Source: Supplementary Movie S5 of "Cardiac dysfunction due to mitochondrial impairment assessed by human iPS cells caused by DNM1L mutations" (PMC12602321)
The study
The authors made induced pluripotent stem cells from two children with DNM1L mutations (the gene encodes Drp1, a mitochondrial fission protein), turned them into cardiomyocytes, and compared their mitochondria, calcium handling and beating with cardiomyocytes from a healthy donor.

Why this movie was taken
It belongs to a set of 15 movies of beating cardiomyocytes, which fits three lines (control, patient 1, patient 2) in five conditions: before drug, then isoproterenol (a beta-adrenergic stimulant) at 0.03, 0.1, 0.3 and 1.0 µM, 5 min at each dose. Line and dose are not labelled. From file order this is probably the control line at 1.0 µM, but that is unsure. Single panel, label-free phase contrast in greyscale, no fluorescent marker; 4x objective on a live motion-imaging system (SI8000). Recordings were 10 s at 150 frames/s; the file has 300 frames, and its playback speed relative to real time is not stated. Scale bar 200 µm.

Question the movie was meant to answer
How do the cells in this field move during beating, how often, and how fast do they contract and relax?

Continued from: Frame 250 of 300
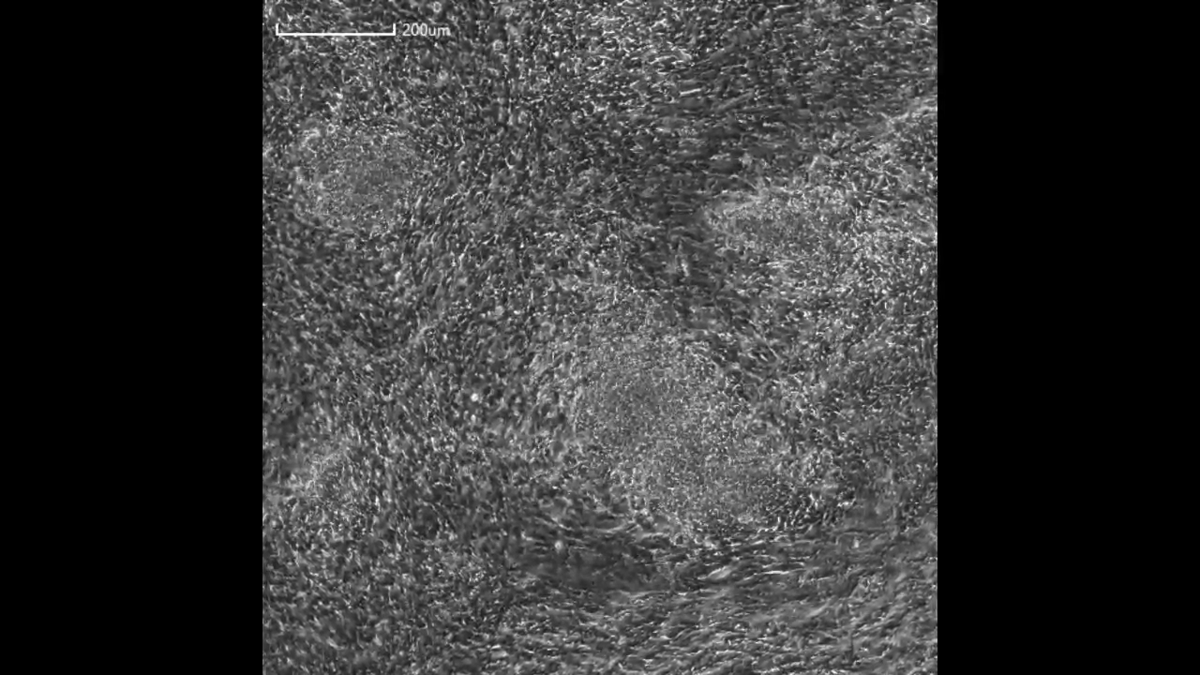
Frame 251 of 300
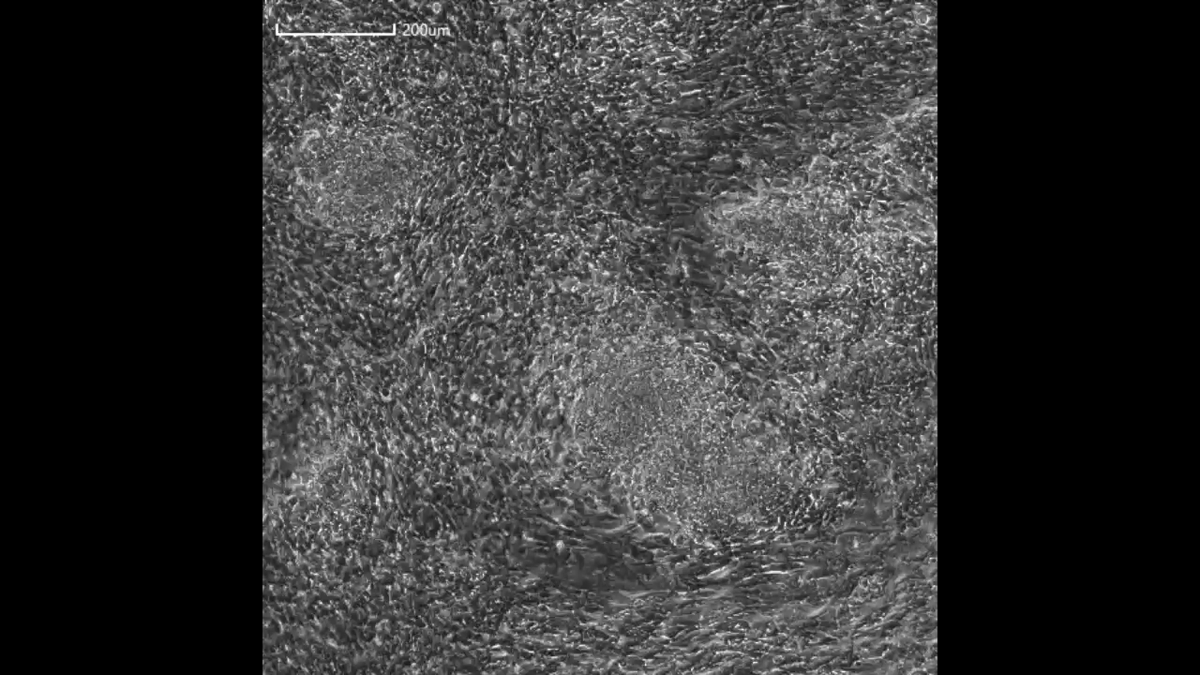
The sheet has left diastole and is beginning its next contraction. Between frames 250 and 251 the refractile body in the lower aligned band moves about 2 µm toward the central cluster. Cells on the cluster's flank beyond the rounded cell move about 3 µm toward the lower band, and those between the cluster and the other dense patch shift 2 to 3 µm toward the cluster. The rounded cell is carried about 1 µm toward the band, as at the start of the previous beat. Outlines also become crisper across the whole field at once, a video refresh and not cells rounding up or tensing.

Several regions start within a single frame, about 33 ms if the file spans 10 s. This is what an electrically coupled sheet should do, since conduction at about 0.2 m/s, as measured in other such sheets (PMC7511828), would cross this field in roughly 6 ms. Calcium is therefore probably already rising in most of the field, although phase contrast shows neither voltage nor calcium.

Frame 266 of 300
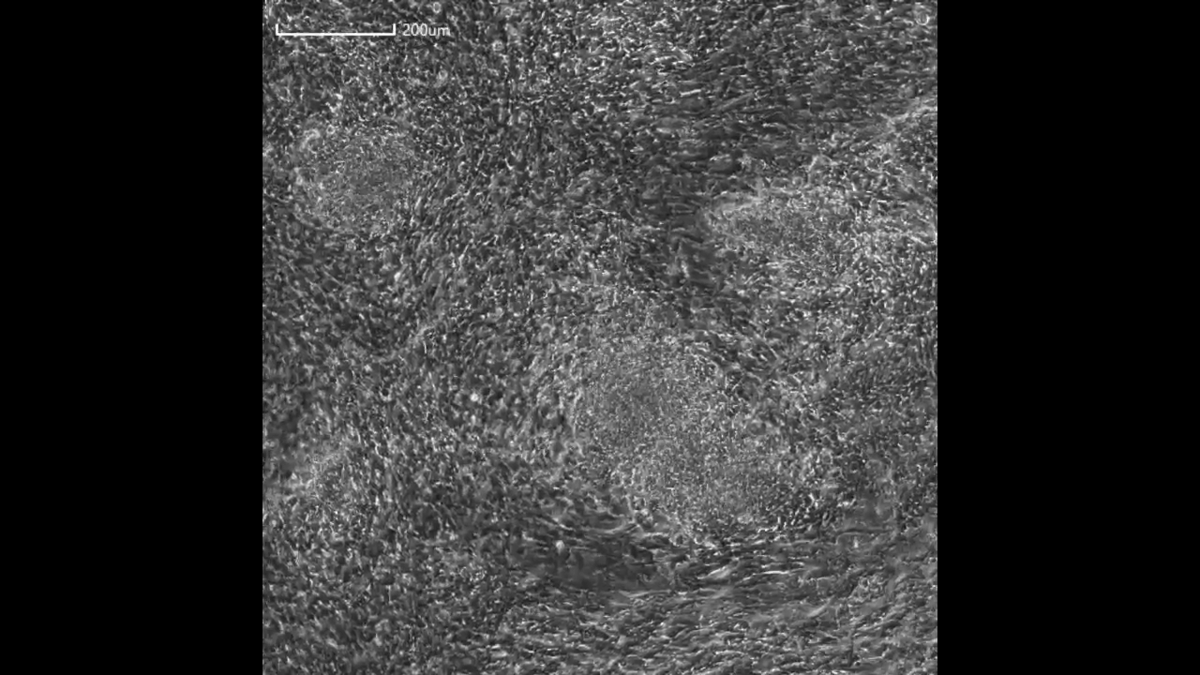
The sheet has completed one more beat and is just entering the next. The contraction under way at frame 251 drew the refractile body in the lower band about 6 µm toward the central cluster by 253; at 256 it was about half back, just as the rounded cell stood about 4 µm along the cluster's flank. The body was at rest by 259 and the rounded cell by about 261, and the sheet stayed quiet through 265. At 266 the body has again moved nearly 2 µm inward and the rounded cell about 1 µm the opposite way, toward the lower band.

Frame 266 therefore matches 251 as an early contraction, as the 15-frame cycle predicts. At about 0.5 s per beat if the file spans 10 s, calcium removal and crossbridge detachment are probably fast enough for the cells to relax fully before the next beat; incomplete clearance should leave them partly shortened. Steadiness has a limit, though: beat-to-beat variation well under one frame, about 33 ms, is hard to resolve, and normal-looking motion does not report mitochondrial function.

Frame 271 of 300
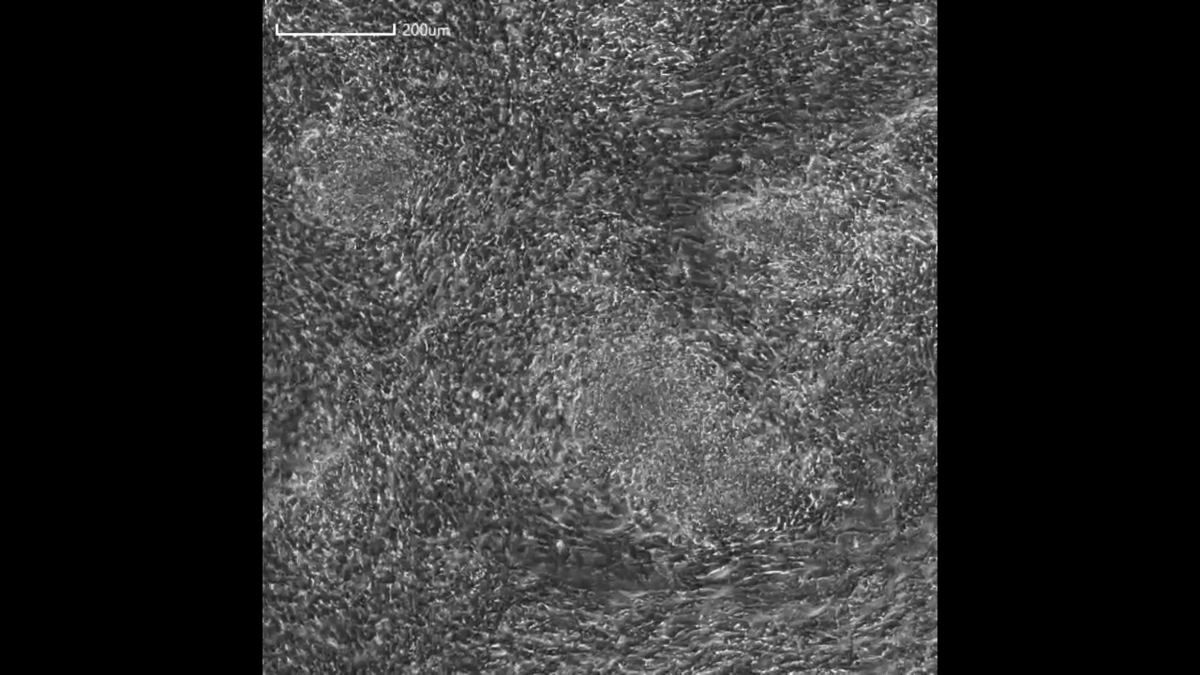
The sheet is partway through another beat, with regions in different mechanical phases. The refractile body in the lower band, already moving at 266, is drawn in by about 5.5 µm at 268, still near its peak at 269, and about half back by 271. The rounded cell, carried about 1 µm toward the band at 266, crosses its rest position at 267 and then shifts steadily away from the band, standing about 4 µm out at 271, matching frame 256 one cycle earlier.

Calcium is probably already falling and crossbridges detaching in the lower band while cells on the rounded cell's band side still bear force. The flank cells beyond it, which had moved almost 5 µm toward the band, are themselves easing back by 271. Because the rounded cell moves first with these flank cells and then against them, a fading opposing pull is a good explanation for its late shift, though later local shortening is not excluded. Displacement sums the pull of many cells, so neither landmark measures any one cell's contraction speed.

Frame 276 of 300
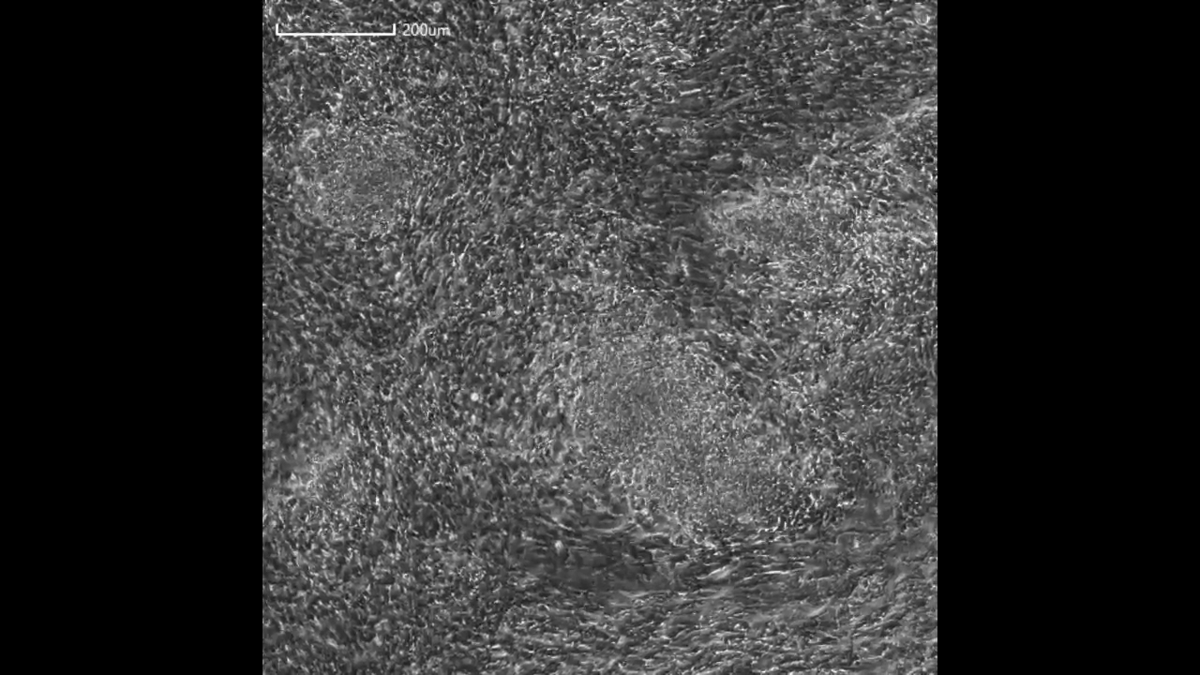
The sheet finishes relaxing and enters diastole, with the cells beside the cluster making the larger part of the remaining recoil. The rounded cell, about 4 µm out at frame 271, slides steadily back toward the lower band, is still 1 to 1.5 µm short of rest at 274 and arrives at about 276. The refractile body, already about half back, moves another 2 to 2.5 µm away from the cluster and settles by about 274.

The regions thus come to rest about two frames apart, so the delay seen during the pull persists through relaxation. Late-relaxing cells on the band side of the rounded cell may keep a little load on their neighbours; slow crossbridge detachment or viscous tissue could do the same. Underneath, calcium is probably being removed by SERCA and the sodium-calcium exchanger, while stretched titin, matrix and neighbours restore cell length. From the first movement at 266, the body needs about eight frames to reach rest and the rounded cell about ten, roughly 0.27 and 0.33 s if the file spans 10 s.

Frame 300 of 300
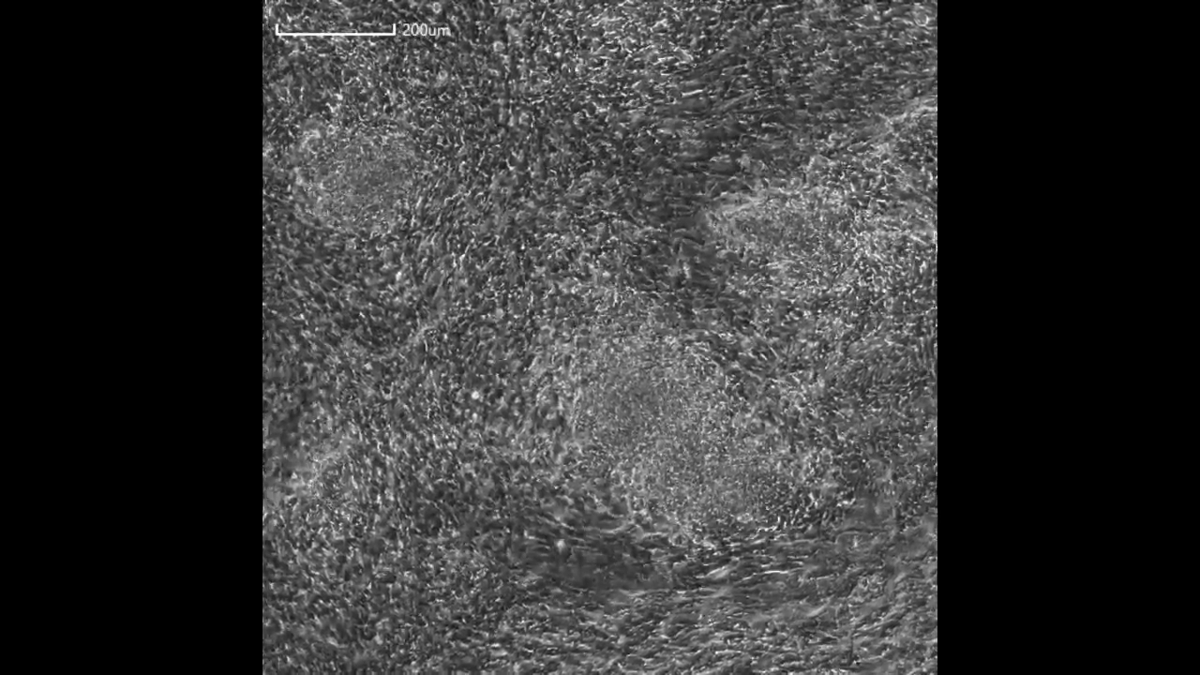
The sheet ends the recording in a contraction that is already fading in the lower band and near its furthest beside the cluster. After a beat that began at about frame 281 and was easing at 285, the refractile body is at or near rest by 288 and stays there through 295. It has moved about 3 µm toward the cluster by 296, peaks at about 6 µm at 298 and has eased to about 4 µm at 300. The rounded cell is carried slightly toward the band at 295 to 296, then moves out and stands about 3 µm along the flank at 300.

Frame 300 closely matches 285, and frame 1 was late in the same phase, so the file holds about 20 beats: roughly 120 per minute if it spans 10 s. Calcium release and crossbridge recruitment probably recur reliably, with ATP supply keeping pace over this short window. Whether isoproterenol set this rate, or this line differs from the patients', needs the companion recordings.

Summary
This cardiomyocyte sheet beats as a coupled tissue, and all shortening seen is reversible. In cardiomyocytes generally, an action potential releases calcium, myosin pulls on actin, and calcium removal lets stretched neighbours recoil; none of these molecular steps is visible here. The recording opens late in a contraction, relaxes by about frames 5 to 7 and rests until a new beat starts at frame 12. Twenty onsets follow every 15 frames until frame 300, which ends in a contraction already easing in the lower band. In each beat the refractile body in the lower band is drawn about 6 µm toward the central cluster. The rounded cell beside the cluster is first carried about 1 µm toward the band, then about 4 µm the other way, lagging the body by two to three frames. The body rests for about half the cycle, the field as a whole for somewhat less. I see no clear weakening or lasting shortening. If 300 frames span 10 s, as seems likely, one beat takes about 0.5 s.

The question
The movie answers this partly. Movement is clear: most of the field shifts by 1.5 to 6 µm in locally different directions, while the cluster's core moves 1 µm or less, and everything returns (compare contracted frames 164 and 300 with resting frame 265). Frequency is clear in frames, 14.95 per beat with little variation, but 120 per minute holds only if the file spans 10 s. The body moves inward over two to three frames (236 to 238) and returns in about five (239 to 243). Its fastest steps are then roughly 110 µm/s inward and 50 µm/s outward, poorly resolved at this frame spacing. Movies S1 to S4 show this same field, which fits five conditions of one line. On the same time assumption they beat at about 49, 53, 142 and 137 per minute, so this sheet is more than twice as fast as in S1, probably the pre-drug recording. Line identity, dose and any mitochondrial effect remain unlabelled.

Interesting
First, the rounded cell moves late (frames 236 to 246 and 266 to 276). The lag is well supported, its cause is not. Cells on the cluster's flank beyond it start at least as early as the body and move about 5 µm toward the band, whereas cells on its band side move 5 to 6 µm the opposite way. It probably sits where opposing pulls meet, so a shift in force balance can explain the lag without late activation. Simultaneous voltage, calcium and motion imaging would test this.

Second, movement is unequal. The largest displacements surround the central cluster and reach the upper edge, about 4 µm, and the cluster's far side, about 3 µm; the core and the deeper lower band move only about 1 µm. I am confident of the pattern. Balanced forces, greater thickness, stiffer matrix or non-myocytes could cause it; traction-force microscopy and troponin staining would separate these.

Third, the faster rate compared with S1 comes mainly from a shorter rest. The contracted phase lasts about six frames at half height in both, but the sheet is near rest for about 43% of the time here and 76% in S1. Mean displacement is smaller here (about 2.2 against 2.9 µm), and its fastest fall is slower, so these two recordings do not show quicker relaxation of the field as a whole. Less synchronous relaxation or less calcium released per beat could contribute. Relaxation still looks complete before every beat; pacing at matched rates with calcium imaging could find where diastole fails, and whether DNM1L-mutant lines fail earlier.

